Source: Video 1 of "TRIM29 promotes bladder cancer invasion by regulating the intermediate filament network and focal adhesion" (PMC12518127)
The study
The authors use cultured human invasive bladder cancer cell lines, with the gene TRIM29 intact or knocked out, to ask what the TRIM29 protein does in cell migration and how it relates to keratin 14 (K14), an intermediate filament protein.

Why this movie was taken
It is one of four live movies of K14 in cells with or without TRIM29. This one shows cells with normal (wild-type) TRIM29, most likely the UM-UC5 line (the other line used is UM-UC14; the file caption does not say which). The cells carry K14 fused to mCherry (red). They were grown on collagen-coated cover glass inside a culture insert, which was removed so that they could move into empty space. Single panel, confocal, 63x oil objective. The printed clock runs from 0000 to 23:44, probably hours:minutes, or about 15 min per frame over 96 frames; the methods state 3-min intervals, so timing is uncertain. Scale bar 50 µm.

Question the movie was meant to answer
How is K14 arranged in these cells over time, and how do the cells' shape and position change?

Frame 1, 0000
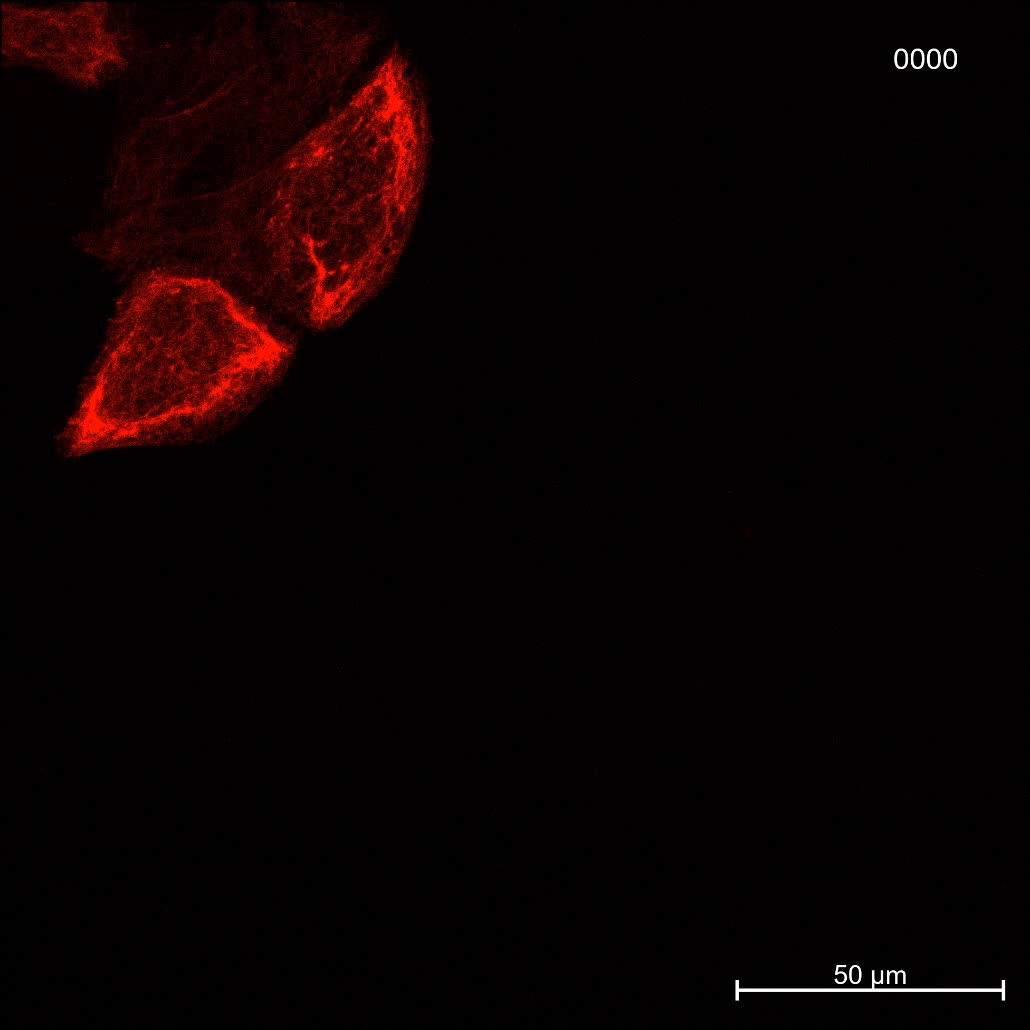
These bladder cancer cells sit at the edge of a sheet that has just been given free collagen to move into, and the experiment follows how their keratin skeleton is rearranged as they do so with TRIM29 intact. K14 is a type I keratin that pairs with a type II partner, usually K5, to build tough, flexible filaments. In other epithelial cells these filaments anchor at desmosomes and hemidesmosomes, and the network turns over constantly: particles form near the periphery, drift inward with actin flow, join bundles and are later recycled. Actin drives protrusion, while keratin resists deformation and can stiffen or steer the cell. Only K14-mCherry is visible here, so membrane, actin and TRIM29 itself must be inferred.

At the start, two strongly expressing edge cells hold an intact filamentous network. In the lower cell, about 45 µm long, thick K14 bundles frame a finer mesh and converge at its corners, as if bearing tension between anchorage points. Outside the bundle facing open space lies a fainter, rounded fringe of K14, probably a lamella spreading onto the collagen. Its neighbour also concentrates bundles along its free side. Dimmer cells behind probably carry less reporter, or lie partly out of focus. One frame cannot yet show movement.

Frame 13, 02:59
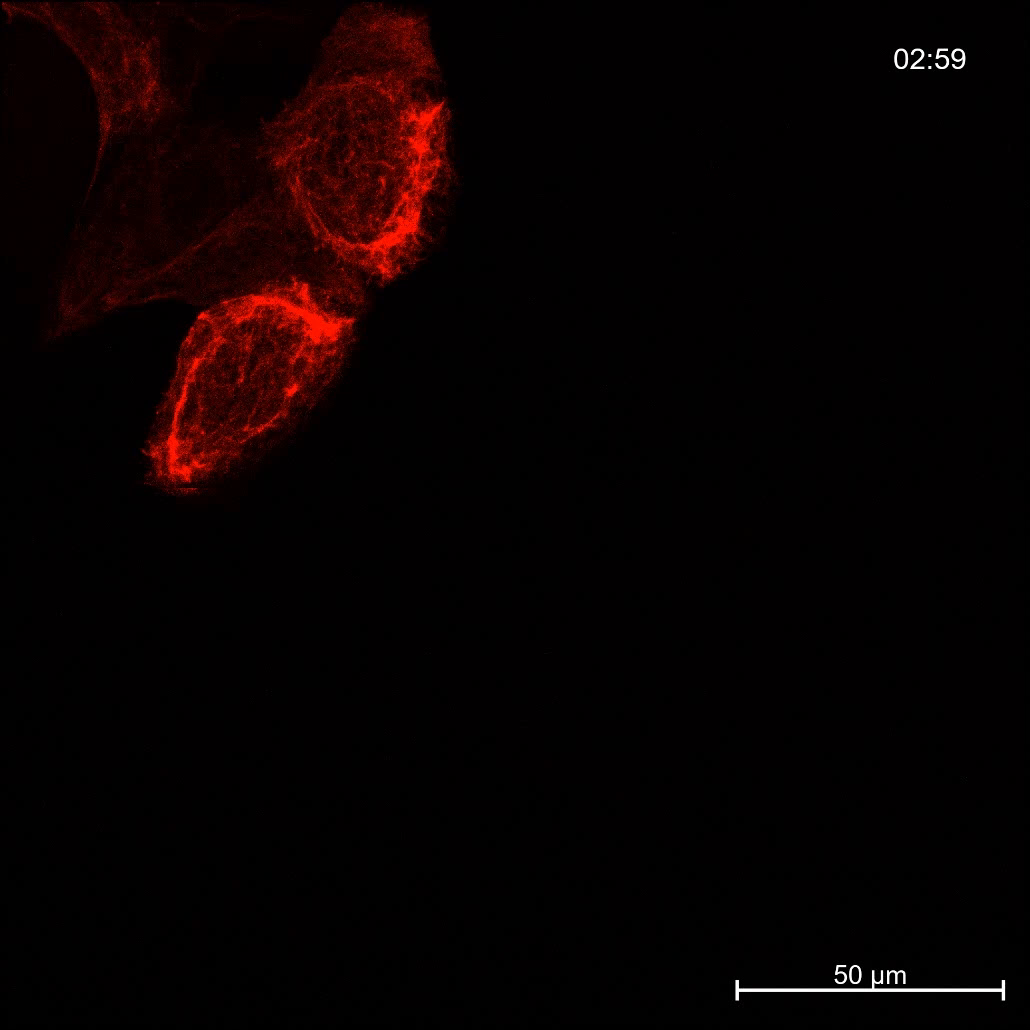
The lower edge cell is moving and repolarising its keratin as it goes. Its body shifts roughly 14 µm along and outward from the sheet edge, about 5 µm/h if the clock reads hours, and its rear corner is drawn forward farther than its front corner, so the cell narrows. Its neighbour advances much less, which argues against stage drift.

K14 changes sides in the moving cell: the thick bundle facing open space loosens within the first hour or so into finer strands, while a strong bundle builds along the trailing side and at the neighbour-facing corner. Probably filaments are disassembling or being swept back by actin flow at the front, leaving a more deformable margin, while the rear bundle bears contractile load.

The upper cell does the opposite, keeping dense K14 at its free margin with short filaments splaying outward, and a curved cage appears around what is probably its nucleus. So front-edge K14 is not simply lost in edge cells. The dim cell behind stretches into a tapered tail.

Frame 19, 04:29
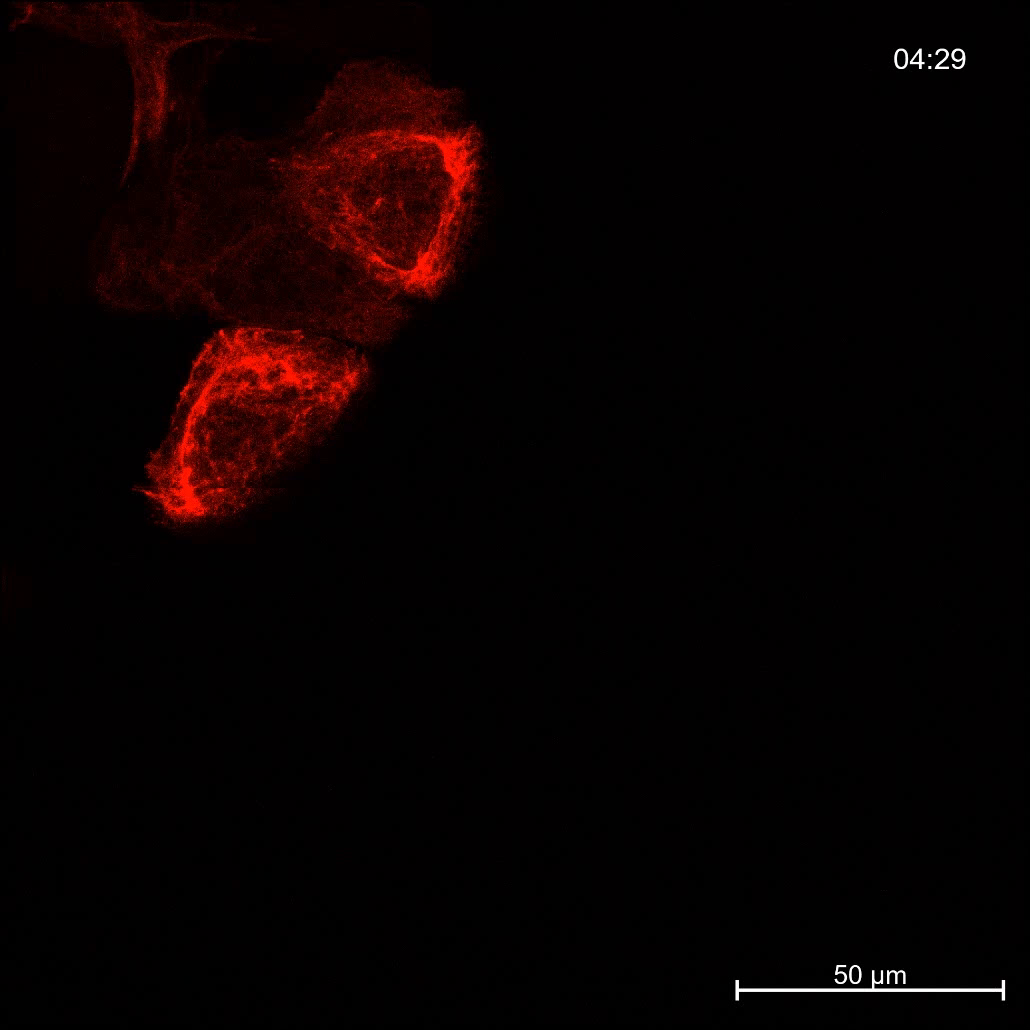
The upper edge cell is now migrating into open space, and it does so with K14 massed at its front. Its free margin advances about 6 µm, mostly before 04:00, while the bristly filaments there consolidate into a smooth cable that curves around the probable nucleus. Fine strands fan back into the tapering rear. Dense front keratin therefore does not prevent advance, which weakens my suggestion that the margin must loosen first. Actin flow may be sweeping filaments into a perinuclear cage behind a thin, K14-poor lamella.

The lower cell largely pauses, then shifts about 7 µm away from its neighbours after 04:00. Its trailing-side bundle persists, but the neighbour-facing one moves inward and opens into a coarse mesh, perhaps because tension or anchorage at that contact changes. The cells' different timing argues against drift.

The dim cell behind withdraws its tail as its front pushes between the two bright cells. Though weakly labelled, it too is moving toward free space, so neighbours remain close without marching in step.

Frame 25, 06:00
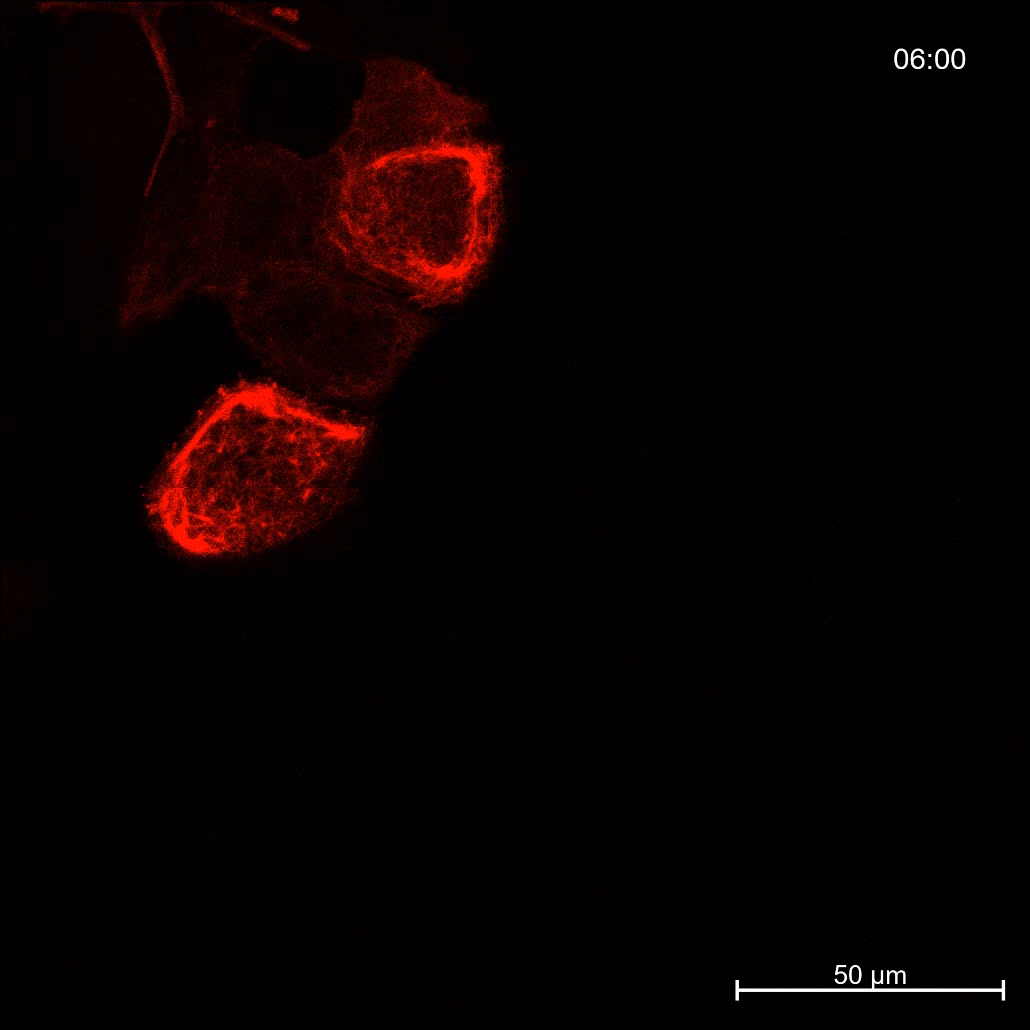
Both bright edge cells are pulling up their rears faster than their fronts advance, so each becomes more compact. The upper cell's tapered rear shortens by roughly 12 µm while its free margin gains about 4 µm, and by 05:00 the strands behind close into a K14 ring around the probable nucleus, still thickest in front.

The lower cell's neighbour-facing side retreats about 10 µm, its far end moving about 6 µm. Its K14 breaks into coarse strands around 05:00–05:30, then gathers by 06:00 into one strong arc along the trailing and neighbour-facing margins, leaving fine mesh and short pieces toward open space. Such rapid rebuilding suggests existing filaments are re-bundled, probably by actomyosin contraction, more than newly made. Opposite polarity in two advancing cells suggests K14 position alone does not set direction.

The dim material behind now resolves into at least two cells, not one as I described; the nearer follows the lower cell's retreating side, narrowing the space between them.

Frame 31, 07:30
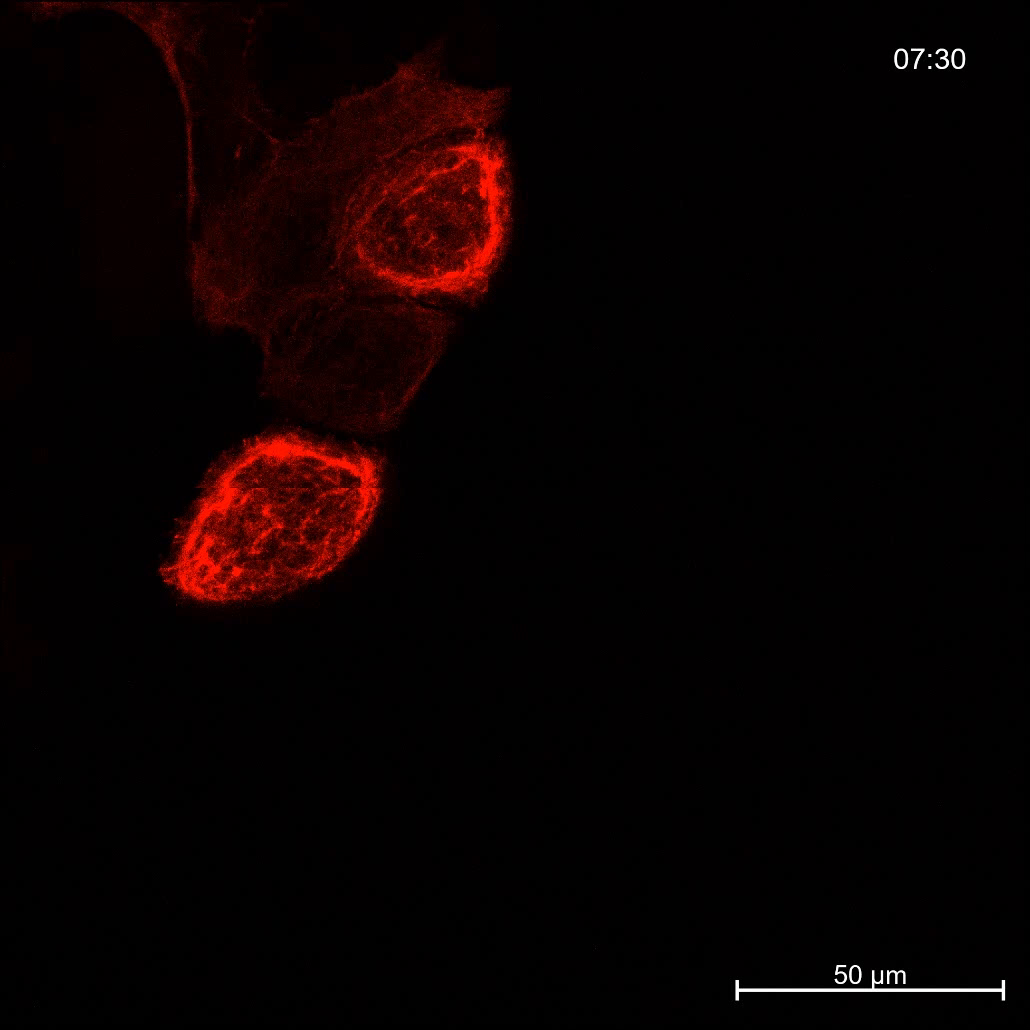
The lower edge cell takes a step away from its neighbours, extending first and retracting afterwards. Until about 06:30 its far end creeps forward while its neighbour-facing side barely moves, so the cell lengthens. Between 07:15 and 07:30 that side jumps roughly 5 µm, bringing the whole step to about 9 µm. This sequence suggests adhesions held the rear until contraction released them.

The rear K14 arc persists throughout, but from about 07:00 K14 bundles along the free margin too, and by 07:30 a cortical ring encloses coarse inner strands. Its one-sided arrangement was therefore temporary. Contraction may be gathering mesh into bundles, although a rounder cell in a different focal plane could add to this impression.

The upper cell advances only about 2 µm, keeping its front cable while its rear strands separate into nested arcs. The dim cells are far from passive: one draws in its rear by about 13 µm, another spreads behind the upper cell, and the nearest follows the lower cell across the vacated space, leaving only a narrow gap.

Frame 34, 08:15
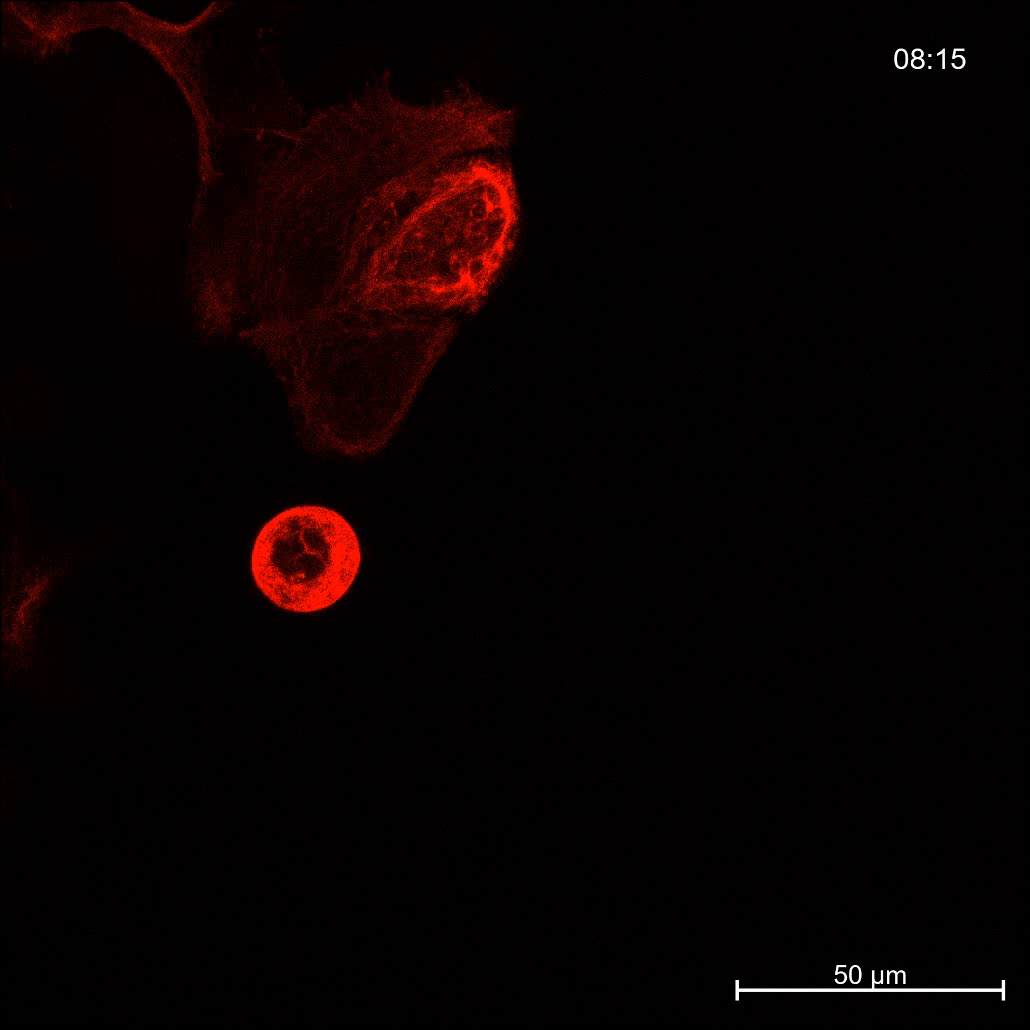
The lower edge cell stops migrating and rounds up, probably to enter mitosis. Within 45 minutes on the clock it shrinks from about 45 µm long to a smooth, 20 µm circle. K14 first clears from a central oval at 07:45, probably the nucleus now crossed by the focal plane as the cell rises; the neighbour-facing end, scanned in a separate band, still holds flat cables, so rounding probably begins within a single scan. Its bundles then merge into a dense shell by 07:59, and by 08:15 a few strands cross the dark centre. In other epithelial cells, mitotic kinases phosphorylate keratins and loosen filaments while cortical actomyosin rounds the cell; here the shell could be soluble K14 or crowded filaments. Detachment or early death remains possible, but no blebs appear. The rear jump and cortical ring I read as a migration step by 07:30 may have been early rounding.

Specks of K14 briefly left at the neighbour-facing side suggest torn retraction fibres. The nearest dim cell extends about 6 µm into the vacated space and narrows its tip. The upper cell's cage tightens, with round K14-free gaps opening near its front.

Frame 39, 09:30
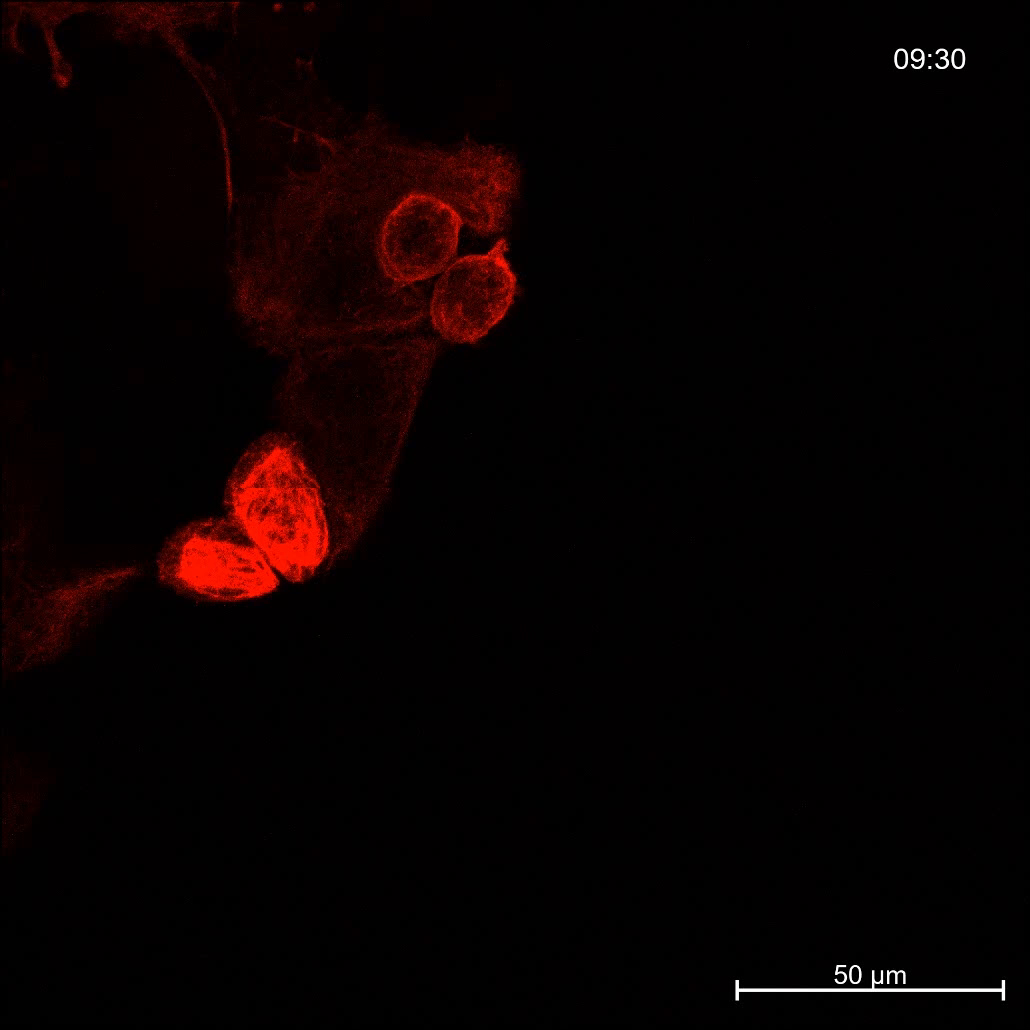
Both bright edge cells divide, which confirms mitosis in the lower one and rules out the early death I left open. Its cleavage furrow is deep by 08:44, and two daughters stand nearly apart by 08:59. They then flatten and press together again, and by 09:30 thick K14 strands fill both. Such fast recovery suggests that inherited K14 is reassembled, probably as mitotic phosphorylation is reversed, more than newly made.

The upper cell rounds by 08:44, thins its K14 to a cortical shell by 08:59, and is two 14 µm daughters by 09:30. Its tightening cage and gaps at 08:15 were therefore probably early mitotic rounding. Rounding to division takes about 45–60 clock minutes in each, plausible for human cells and supporting 15-minute frames; 3-minute frames would make it implausibly quick.

The nearest dim cell advances about 20 µm to meet the lower daughters, restoring apparent contact, while another extends a tapered process toward them.

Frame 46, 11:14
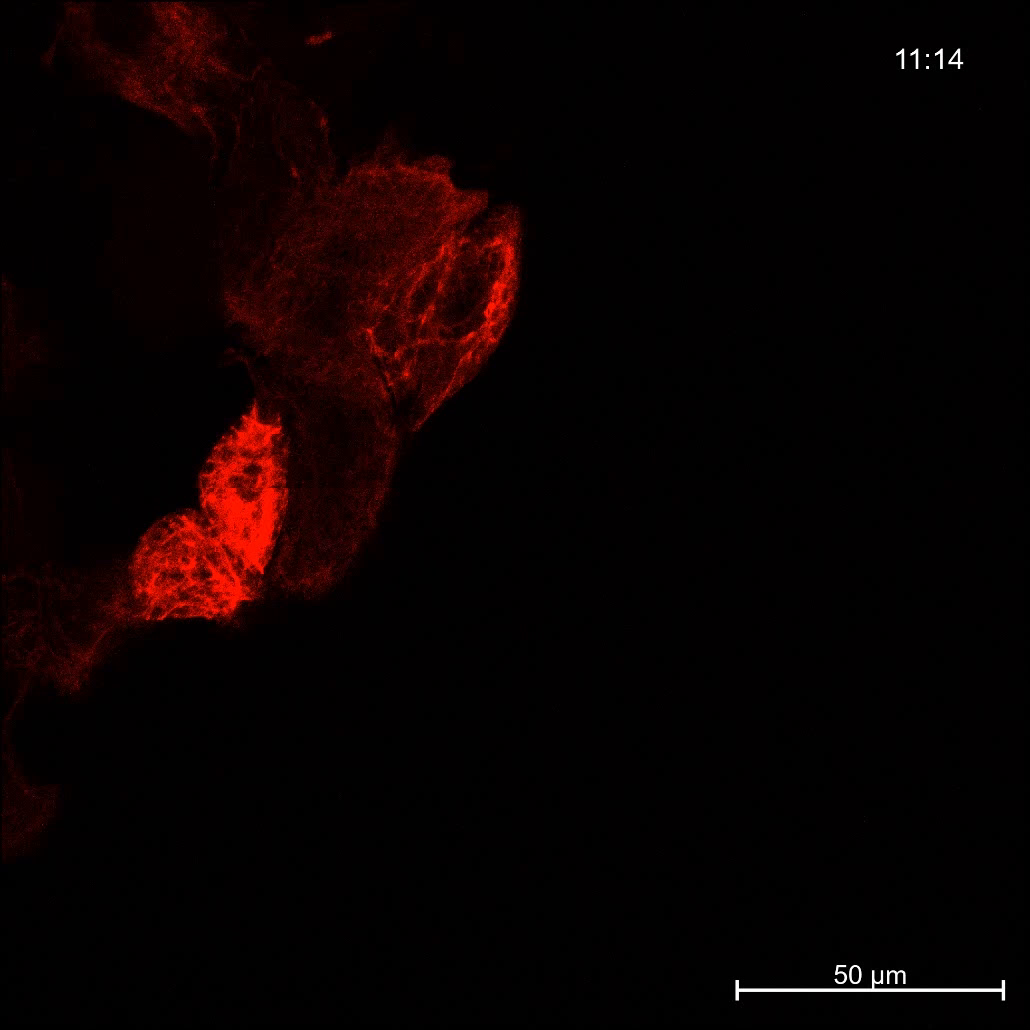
The upper daughters respread and rebuild filaments from the cortical K14 shell they inherited. The sisters are out of step: by 09:59 the inner one has strands while the outer one still keeps a smooth shell, and by 10:30 both hold coarse strands and clumps. By 11:14 an open mesh spans the pair, about 40 µm long, with a thick bundle again at the free margin. Dephosphorylated keratin is probably reassembling, perhaps on shell remnants. The pair lengthens along the sheet edge but barely advances outward. Its sister boundary is now hard to follow, so the sisters may overlap.

The lower daughters stay compact, exchanging parallel strands for dense mesh with short bristles at the edges. They shift 5–7 µm back from open space as the nearest dim cell slides along their free side, taking the outer position. Crowding by this neighbour could explain the shift. High K14 thus does not guarantee leadership here. Meanwhile, the tapered process on their other side broadens and reaches them.

